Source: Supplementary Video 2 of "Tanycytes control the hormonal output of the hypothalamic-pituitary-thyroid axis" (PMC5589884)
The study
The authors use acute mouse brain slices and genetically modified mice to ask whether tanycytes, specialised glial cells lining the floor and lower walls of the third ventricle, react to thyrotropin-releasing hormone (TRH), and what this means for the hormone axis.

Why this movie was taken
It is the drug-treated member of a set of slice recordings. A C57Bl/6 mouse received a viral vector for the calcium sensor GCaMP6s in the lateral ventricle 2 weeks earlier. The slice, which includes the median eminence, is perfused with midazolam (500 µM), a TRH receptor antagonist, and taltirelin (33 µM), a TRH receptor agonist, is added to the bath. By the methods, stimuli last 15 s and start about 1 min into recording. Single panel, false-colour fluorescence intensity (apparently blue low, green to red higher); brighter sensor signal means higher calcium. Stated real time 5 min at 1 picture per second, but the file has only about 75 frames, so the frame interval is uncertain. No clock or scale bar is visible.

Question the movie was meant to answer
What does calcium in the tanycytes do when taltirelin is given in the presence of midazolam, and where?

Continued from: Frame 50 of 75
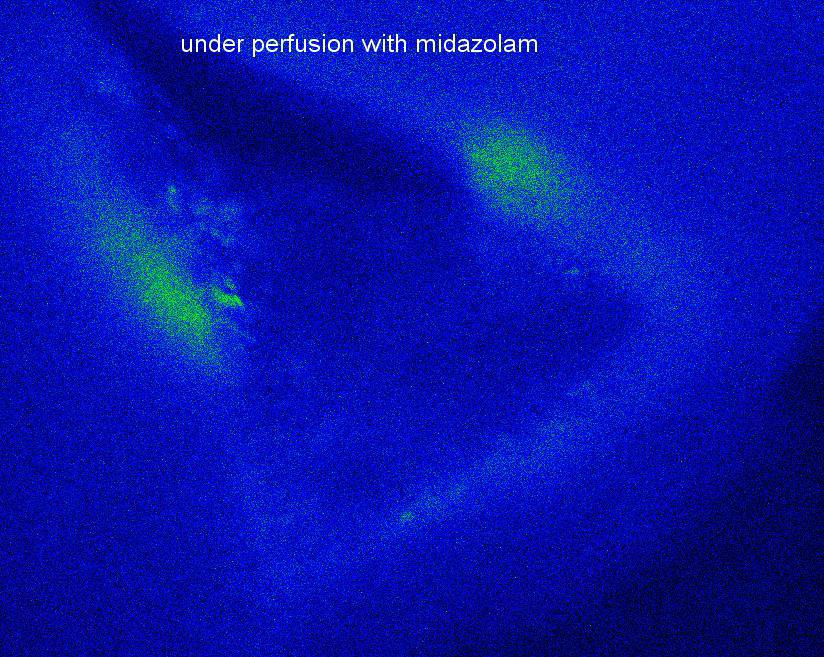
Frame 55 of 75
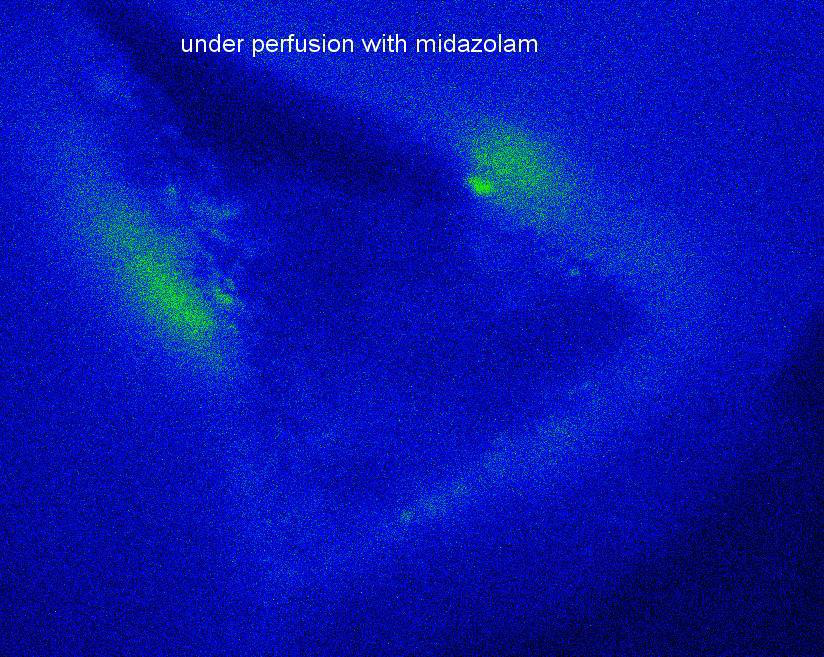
On the less active wall, a cell at the lumen edge of the patch has just fired a strong calcium transient, jumping within one frame to the brightest GCaMP6s signal in the field. The patch beside it stays near baseline, so this looks like sudden store release in one or two cells rather than a wall-wide response. About 155 s after the taltirelin label at 4 s per frame, spontaneous firing is more likely than delayed TRH receptor signalling.

On the other wall, the central cell's signal extends farther along a thin streak toward the lumen, then withdraws over about two frames while the cell body stays moderately bright. Calcium probably filled and cleared from an apical extension, though a neighbour could contribute. As the streak fades, a lower neighbour briefly brightens, and the upper cells show a weak rise that spreads lumenward and dims. This succession allows local coupling without proving it.

The median eminence floor keeps its one lit spot and shows no new recruitment.

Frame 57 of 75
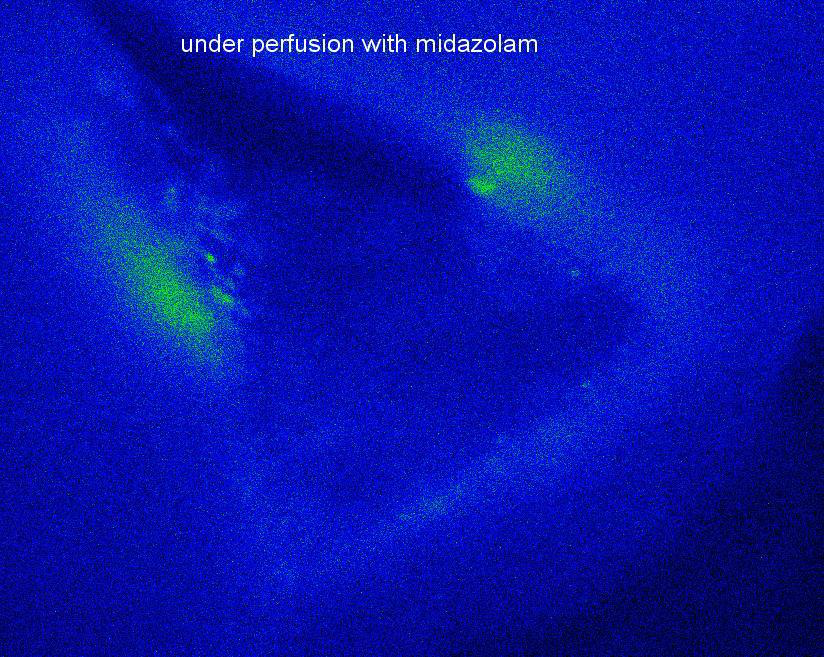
Calcium in the cell on the less active wall is already being cleared after its abrupt release. Its GCaMP6s signal holds for one frame, then weakens in the next but stays above rest. Part of the adjoining patch looks slightly brighter during the hold and then settles, so any spread to neighbours is brief and local. This fast rise and slower fall again fit release from stores followed by pumping, although GCaMP6s itself slows the apparent decay.

On the other wall, the central cell strengthens along an elongated profile, then eases slightly as a small, compact cell just above it fires within one frame. The order would allow a local ATP or gap-junction signal, but this site has fired in changing sequences throughout, so chance is as likely.

Along the median eminence floor, the long-lit spot fades into the band, and one tiny spot stays visible on the lumen side near the less active wall, at the edge of the elongated cell that has recovered. Without wider recruitment about 165 s after the taltirelin label, at 4 s per frame, there is no sign of renewed TRH receptor signalling.

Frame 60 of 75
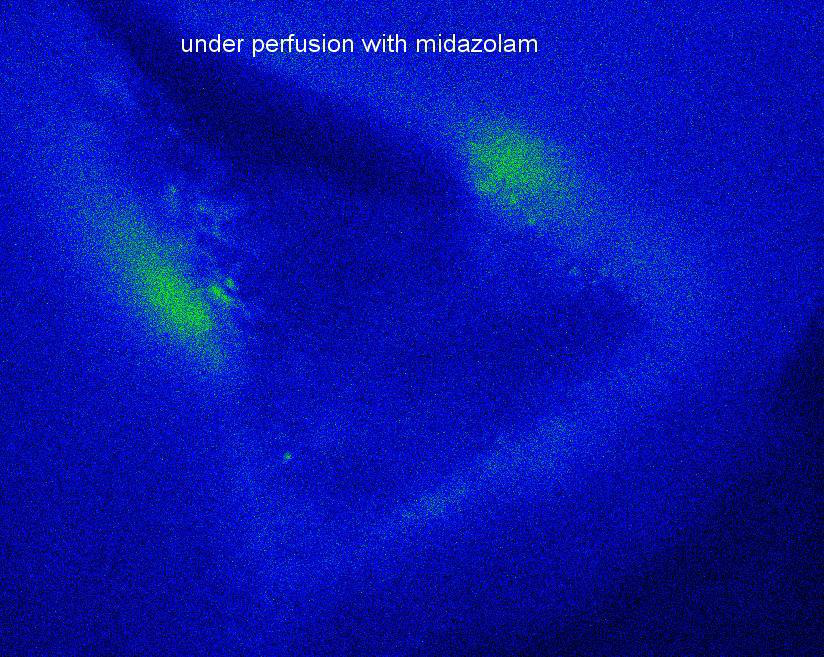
Single cells along both ventricular walls are handing over from one calcium transient to the next, about 175 s after the taltirelin label at 4 s per frame. On the less active wall, the cell that fired abruptly loses the rest of its GCaMP6s signal over three frames, so full recovery takes roughly 15–20 s. As it reaches rest, small spots appear along the patch's lower edge. They could be neighbours recruited late by ATP or gap junctions, but that edge also flickered before the drug.

On the more active wall, the compact upper cell largely recovers within a frame, while the central cell stays high. A small spot immediately on its lumen side then brightens and persists, either a neighbour firing or calcium in an apical extension.

One tiny spot flashes on at the lumen side of the floor's end nearer this wall, but the band along the median eminence stays near baseline. Ongoing calcium release therefore remains local, with no sign of renewed TRH receptor signalling.

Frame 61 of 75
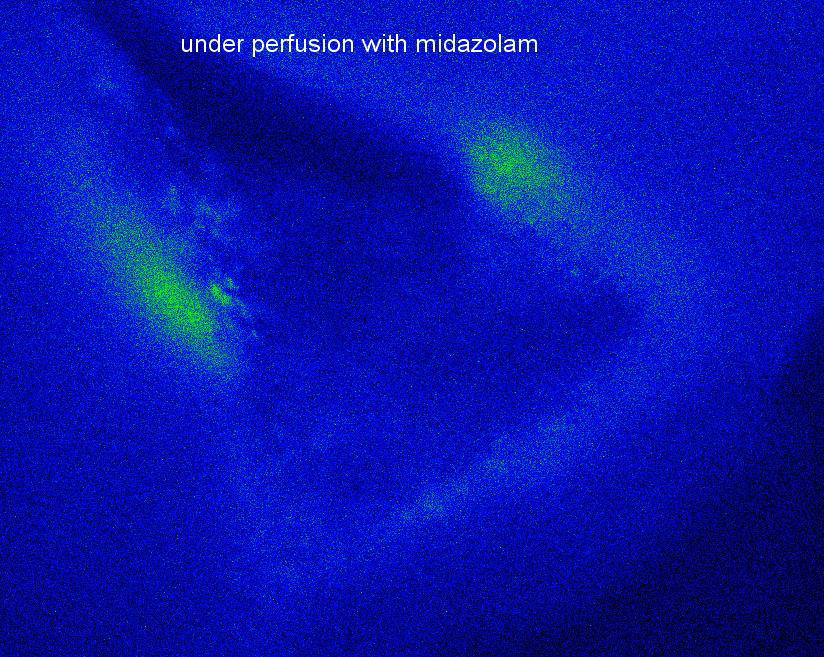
The tanycyte layer stays at rest apart from small local calcium signals, about 180 s after the taltirelin label at 4 s per frame. On the more active wall, the central cell holds its high GCaMP6s signal while the small spot on its lumen side weakens slightly. That cell is therefore still releasing or admitting calcium about as fast as it clears it. A faint string of spots just below it is a little clearer, perhaps a neighbour or process starting to fill, but the change is close to flicker.

The tiny spot on the lumen side of the floor's end is already gone. So short a flash, without neighbours following, fits a very brief calcium event or drifting material better than a sustained receptor response. On the opposite wall, the spots along the patch's lower edge also fade, which weakens the idea of late spread from the cell that fired earlier. The median eminence band shows no recruitment.

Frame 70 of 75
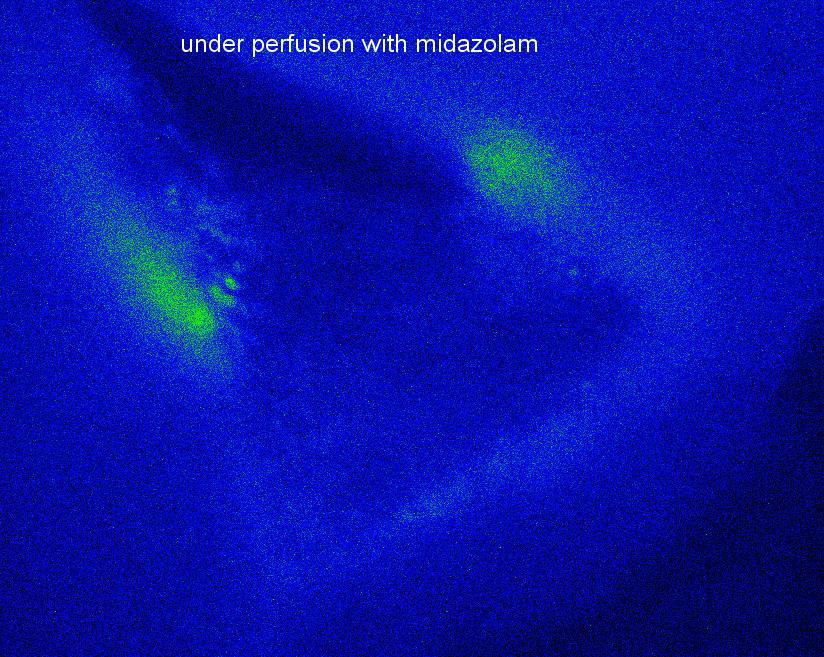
Calcium activity on the more active wall now passes through several cells in turn, about 215 s after the taltirelin label at 4 s per frame. The central cell's GCaMP6s signal rises first and then slowly falls. The small spot on its lumen side strengthens and peaks as the central cell declines, so it is more likely a neighbouring cell than an apical extension. A still smaller spot beyond it brightens at about that peak, then fades. This short, ordered run favours local ATP or gap-junction signalling a little more than earlier sequences did, though chance remains possible.

A blurred focus then lights within the wall patch and starts to ease. It is probably a tanycyte below the focal plane firing, since the rest of the patch stays near baseline.

On the opposite wall, a few spots along the patch's lower edge flash briefly. The median eminence band shows no recruitment, so this late activity looks spontaneous rather than driven by TRH receptors.

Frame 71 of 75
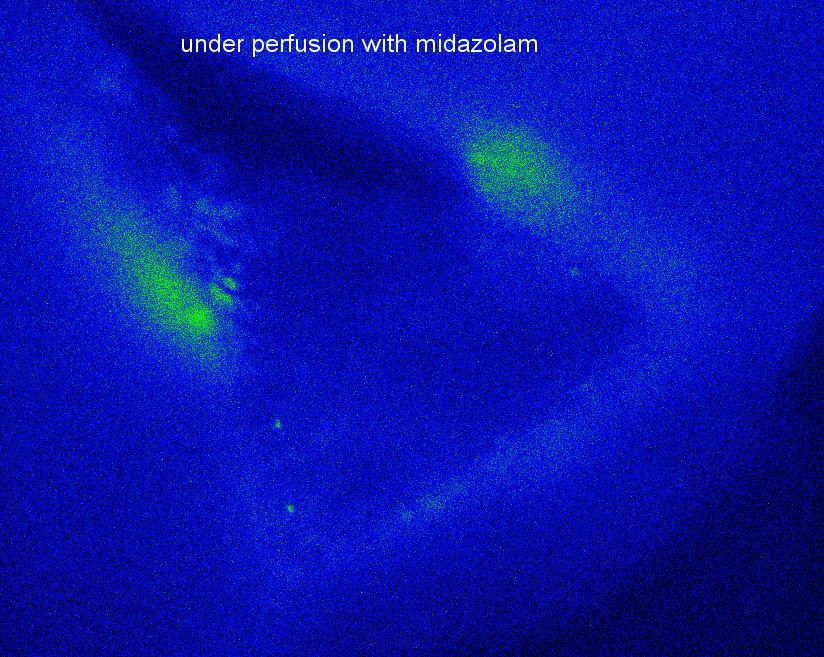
Two small spots near the end of the median eminence floor closest to the more active wall have lit within one frame, about 220 s after the taltirelin label at 4 s per frame. They lie well apart, with no rise in the tissue between them. If they are cells, separate brief store releases that happen to coincide are more likely than a gap-junction wave. A shared trigger such as ATP is possible, and so is bright material drifting into focus, since they are smaller than most of the firing cells. They need to persist or recruit neighbours before they mean more.

On the more active wall, the spot beside the central cell dims as calcium is cleared, ending the ordered run. The deeper blurred focus holds nearly steady, so that probable tanycyte is recovering more slowly than its last easing suggested. The rest of the floor band and the opposite patch stay near baseline, so there is still no receptor-like, tissue-wide response.

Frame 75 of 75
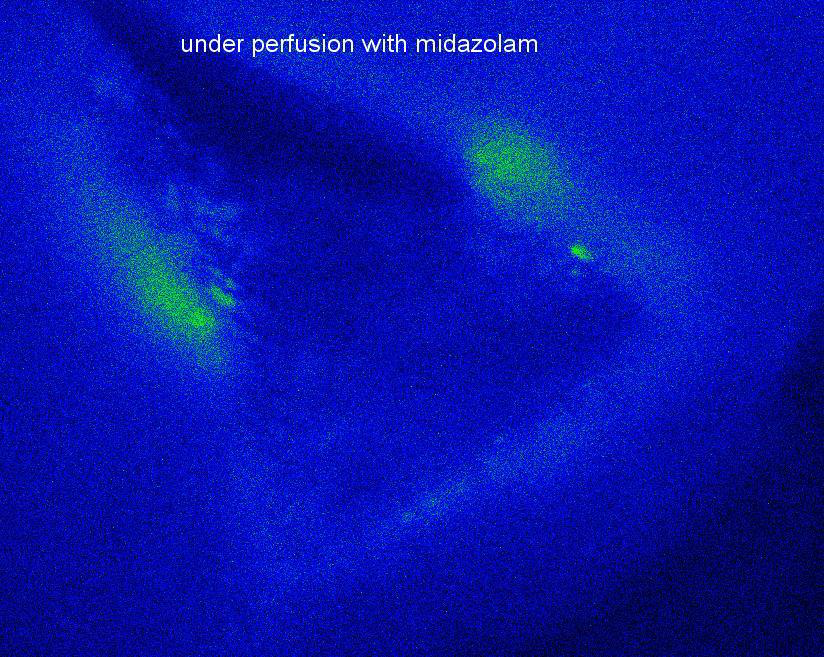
The recording ends, about 235 s after the taltirelin label at 4 s per frame, with one more isolated calcium release. On the less active wall, a lumen-edge cell beyond the patch jumps from near background within one frame and is already slightly weaker in the next. A small spot at the patch's edge flashes in the same frame and vanishes. The tiny spot beside the firing cell was lit beforehand and barely changes, so recruitment is minimal.

The two floor-end spots fade at different times without recruiting neighbours, so they were separate brief events or drifting material. On the more active wall, the central cell stays raised while its neighbour and the deeper focus slowly recover.

Overall, tanycytes kept releasing calcium locally under midazolam, but their floor-wide response to taltirelin shrank to a late, weak rise. In the paired recordings of this slice, the same floor responds about ten times more strongly by fluorescence before midazolam, and nearly as strongly again 20 min after washout. The loss is therefore reversible and not a dying slice, which fits incomplete TRH receptor block. Midazolam also acts on GABA-A receptors, so the receptor involved still needs a genetic or second pharmacological test.

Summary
Tanycytes line the lower third ventricle, and in the median eminence they reach the capillaries where TRH is released. TRH receptors typically act through Gq and IP3 to release stored calcium, which GCaMP6s reports. With midazolam present from the start, single cells on both walls already fired separate transients (frames 1–15, about the first minute at an estimated 4 s per frame). Taltirelin was labelled from frame 16 to 20, and neither the walls nor the median eminence floor rose together during the pulse. About 30 s after the label appeared, the whole floor began a weak rise in the same frame, with one tailed cell at its end by the more active wall firing strongly (frame 24). The rise levelled off at frames 26–28, was still about a third of its peak at frame 36, and was near baseline by about frame 39. One elongated cell on the floor's lumen side stayed high much longer (frames 27 to about 48). Otherwise activity was local: a group on the more active wall fired repeatedly in changing order (frames 37–70), and isolated cells fired on the other wall (frames 32, 55 and 74).

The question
Under midazolam, taltirelin was followed only by a small, late calcium rise, confined to the median eminence floor. Two paired recordings of this same slice give the comparison. Before midazolam, and again 20 min after washout, the same floor rose strongly from about frame 20–21. Here it rose from frame 24, about 12–16 s later. Its peak fluorescence change was roughly a tenth of theirs, and it stayed above half-peak for about half as long. The sensor is not linear, so this is not a tenfold change in calcium. The shared onset, place and timing make residual taltirelin signalling much likelier than clustered spontaneous firing. The walls show no clear response to taltirelin even without midazolam, so their silence here is not evidence of block. Their cells also fire in the paired recordings before the drug, so that activity is not a response to taltirelin.

Together the recordings answer the question well for this slice: midazolam strongly, reversibly but incompletely suppresses the floor response. They are one slice, and midazolam also acts on GABA-A receptors, so repeats and receptor-specific tests are still needed to assign the effect to the TRH receptor.

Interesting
1. The surviving response is late as well as small (frames 24–38). A scaled-down copy of the unblocked response would have been visible at frames 22–23, but the floor was flat. IP3 may build up slowly to the release threshold when few receptors are free. The delay is clear in this slice, but its cause is a guess, and slower drug delivery is possible. Midazolam and taltirelin dose series, with a dye marking drug arrival, would test it.

2. The elongated lumen-side cell stayed high for about 80–90 s after the floor began to recover its calcium. A spot at the same place lights after taltirelin in both paired recordings and also outlasts the floor. It is probably a responsive cell with slow clearance or calcium entry; its type is unknown. A tanycyte marker and removal of external calcium would separate these.

3. The corner cell's signal ran into a tail pointing away from the lumen, and when it ended the body dimmed before the process (frames 24–30). In the paired recordings, several cells at this end show similar parallel tails, as tanycyte basal processes would. Calcium may therefore reach toward the endfeet at the capillaries. I am fairly sure of the shape, but not that the signal reached an endfoot. Line scans along filled processes would show this.

4. One lumen-edge group on the more active wall fired repeatedly before and after taltirelin (frames 1–70), and the same site was active before midazolam. It may be a spontaneous or stressed local network; coupling is uncertain. Faster imaging with P2 receptor or connexin 43 blockers and a viability dye would test this.

